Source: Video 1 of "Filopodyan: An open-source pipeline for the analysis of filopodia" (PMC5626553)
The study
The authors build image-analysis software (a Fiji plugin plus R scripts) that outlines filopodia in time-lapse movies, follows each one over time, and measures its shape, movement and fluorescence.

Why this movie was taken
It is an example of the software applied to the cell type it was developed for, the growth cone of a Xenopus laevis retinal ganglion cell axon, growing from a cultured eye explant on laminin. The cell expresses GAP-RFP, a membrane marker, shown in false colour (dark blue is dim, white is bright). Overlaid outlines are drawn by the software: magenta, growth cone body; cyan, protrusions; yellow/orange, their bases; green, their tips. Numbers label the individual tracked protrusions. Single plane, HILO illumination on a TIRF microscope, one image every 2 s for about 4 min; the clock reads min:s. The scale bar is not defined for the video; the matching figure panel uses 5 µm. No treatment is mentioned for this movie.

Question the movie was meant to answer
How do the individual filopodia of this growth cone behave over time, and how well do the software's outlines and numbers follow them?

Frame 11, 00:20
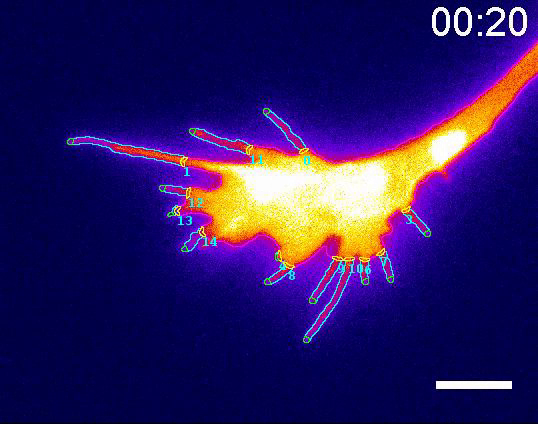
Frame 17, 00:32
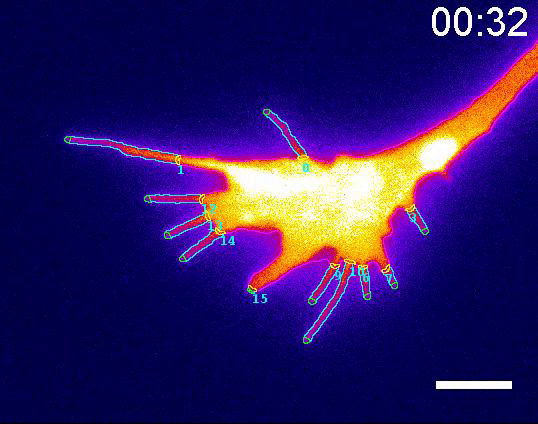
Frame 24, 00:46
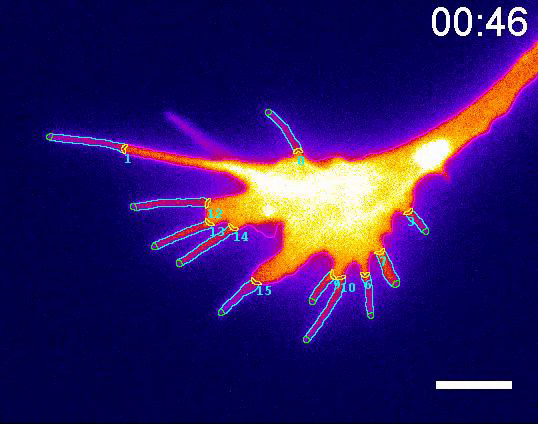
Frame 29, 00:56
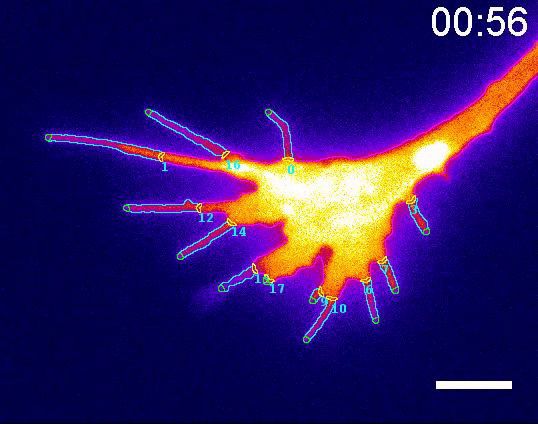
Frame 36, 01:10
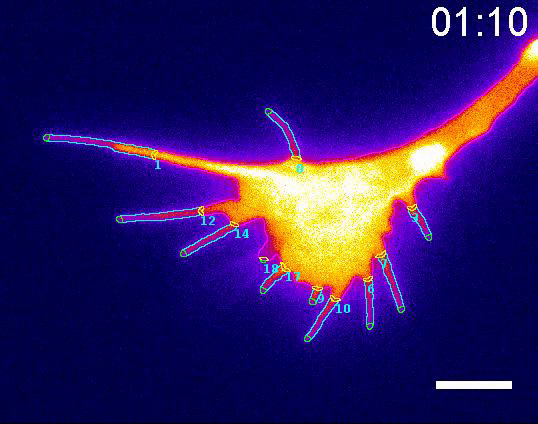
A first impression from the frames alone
All three lobes that tapered into filopodia formed where an earlier filopodium had just been swallowed. Frames: veil fills along 8 to its tip, pushes beyond it, and 15 then grows from that lobe. Veil overtakes 9, swells into a blunt lobe and tapers into 19. A short spike swings onto the base of 17 by about 01:36, a bulge appears there, becomes a lobe by 01:48 and narrows into 22. My notes read these as branched actin converting into bundles. The shared history offers another reading (inference): a buried bundle persists inside the lobe, seeds the local veil swelling, and then resumes growth or is uncovered. A filopodium would then act as a memory of direction that survives being engulfed. Convergent reorganisation of branched actin is known, so the membrane label cannot decide. Three cases in one cell is a small sample, and the link is weakest for 22.

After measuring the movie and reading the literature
New filopodia sometimes regrow where old ones vanished
In one growth cone, two of three claimed lobes did form over a thin protrusion that had just been overrun and then narrowed into a new protrusion nearby, but the third did not, another lobe needed no buried predecessor, and the membrane dye cannot show whether anything survived inside.

Tests that would decide the idea are missing or unfavourable. Bundle survival inside a lobe cannot be tested with a membrane label; the substitute, a brightness ridge, failed its own positive control. A coarse chance test put 29-61% of the outline within 8 px of recently swallowed shaft, and no birth was exceptionally close. Two other movies gave no repeat.

A growth cone advances by throwing out filopodia and filling the gaps with veil. The first reader saw three lobes narrow into filopodia, each supposedly over one just swallowed, and suggested that the buried bundle survives as a memory of direction.

Two of the three sequences are real. The tip of 8 stayed still for 24 s while veil climbed its shaft; by frame 14 nothing was left, a lobe about 1 µm wide continued past the old tip, and 15 grew from it. The tip of 9 barely moved for 76 s; veil overran it at frames 38-40, swelled to about 2 µm wide, and narrowed into 19. The third fails: a faint spike vanished beside 17, 17 was never engulfed, and 22 left the far corner of the lobe.

'All' also fails. Of seven tapering lobes, three followed an engulfed filopodium (one, 14, only likely), two did not (22, 24), and two have no usable history. Filopodium 4 was engulfed and left no successor of its own.

Direction evidence is split. 15 turned 10-13° from 8 and missed its tip by about 0.6 µm. 19 passed within about 0.1 µm of the old tip of 9, yet its lobe first swelled 1 µm to one side, did not pause at the old tip, and its neighbour 10 points the same way.

Video 5 shows two filopodia disappearing as veil fills with no clear successor, and a lobe spreading along a filopodium that stays visible. Video 6 shows filopodia from a VASP-lined edge and corner, a route needing no buried predecessor.

The source paper reports base invasion, veil-retraction births and pre-initiation ENA/VASP enrichment, but not this succession. The nearest opened paper already describes a second extension from an old tip adhesion, with a turn, and overrunning of filopodia is known. What is left as new is two clear overrun-and-regrow events in one retinal growth cone. That is seen; cause and mechanism are untested.

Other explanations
1. Buried bundle persists and resumes growth (about 15%). For: 15, 19 and probably 14 follow engulfment within seconds; old tip of 9 is 1-2 px from the axis of 19. Against: 15 turns 10-13° from 8 and misses its tip by about 0.6 µm; the lobe over 9 first bulges about 1 µm to one side; 22 and 24 lack an engulfed predecessor; 4 left no successor of its own; 0 of 2 other movies. Untested: bundle survival.
2. Adhesion at the old tip biases the new site (possible contributor to either account). For: tips immobile for 24 and 76 s; turn of 15; precedent in PMC5651867. Against: no pause as the front crosses the old tip of 9; no adhesion marker. Untested.
3. Relabelling: 15 is a continuation of 8, renamed because the thick projection at frames 15-16 is not outlined. The lobe is real in the raw signal, so this changes naming rather than the event.
4. Chance proximity on a crowded edge plus selection of three lobes: sufficient for 22, cannot be excluded for 8 and 9 by the coarse test.

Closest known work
Nearest opened paper: PMC5651867. A second filopodium extension starts from a nascent adhesion at the old filopodium tip, with Arp2/3, integrin and vinculin, and changes direction (n=85). Same: reuse of the old tip site, with turning. Different: myosin X-expressing cells, and no full veil engulfment in the passages read. It also states, citing Varnum-Finney and Reichardt 1994 and Steketee and Tosney 2002 (neither opened), that lamellipodia can advance along filopodia and embed their bundles.
PMC4167701 (opened): fibroblast filopodial adhesions overrun by lamellipodium; no regrowth in passages read.
PMC2639383 (opened): Arp2/3 spots in filopodia; no engulf-regrow sequence in passages read.
PMC2229861 (opened): lamellipodia-to-filopodia transition with no buried bundle needed.
PMC9016625 (abstract only): growth-cone bundles reach deep into the interior.
Left as new: only the full overrun-then-regrow sequence in a retinal growth cone, two clear events in one cell.

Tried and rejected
Buried shaft as a brightness ridge: the control (veil-covered shaft of 10) gave no ridge, so the test cannot detect one; sampling in the lobe of 8 was also off-centre by about 10 px. Fixed-threshold front tracking along the axis of 8 failed, so kymographs and widths were used. Automatic tip tracking failed for 15 and late 19; those were read from frames. Distance-to-swallowed-territory test kept only as rough, since overlay fragments enter the mask and the whole outline, not just the front, was the reference. Not run: edge-shuffle of lobe origins over many cells, and any actin, adhesion or Arp2/3 test.

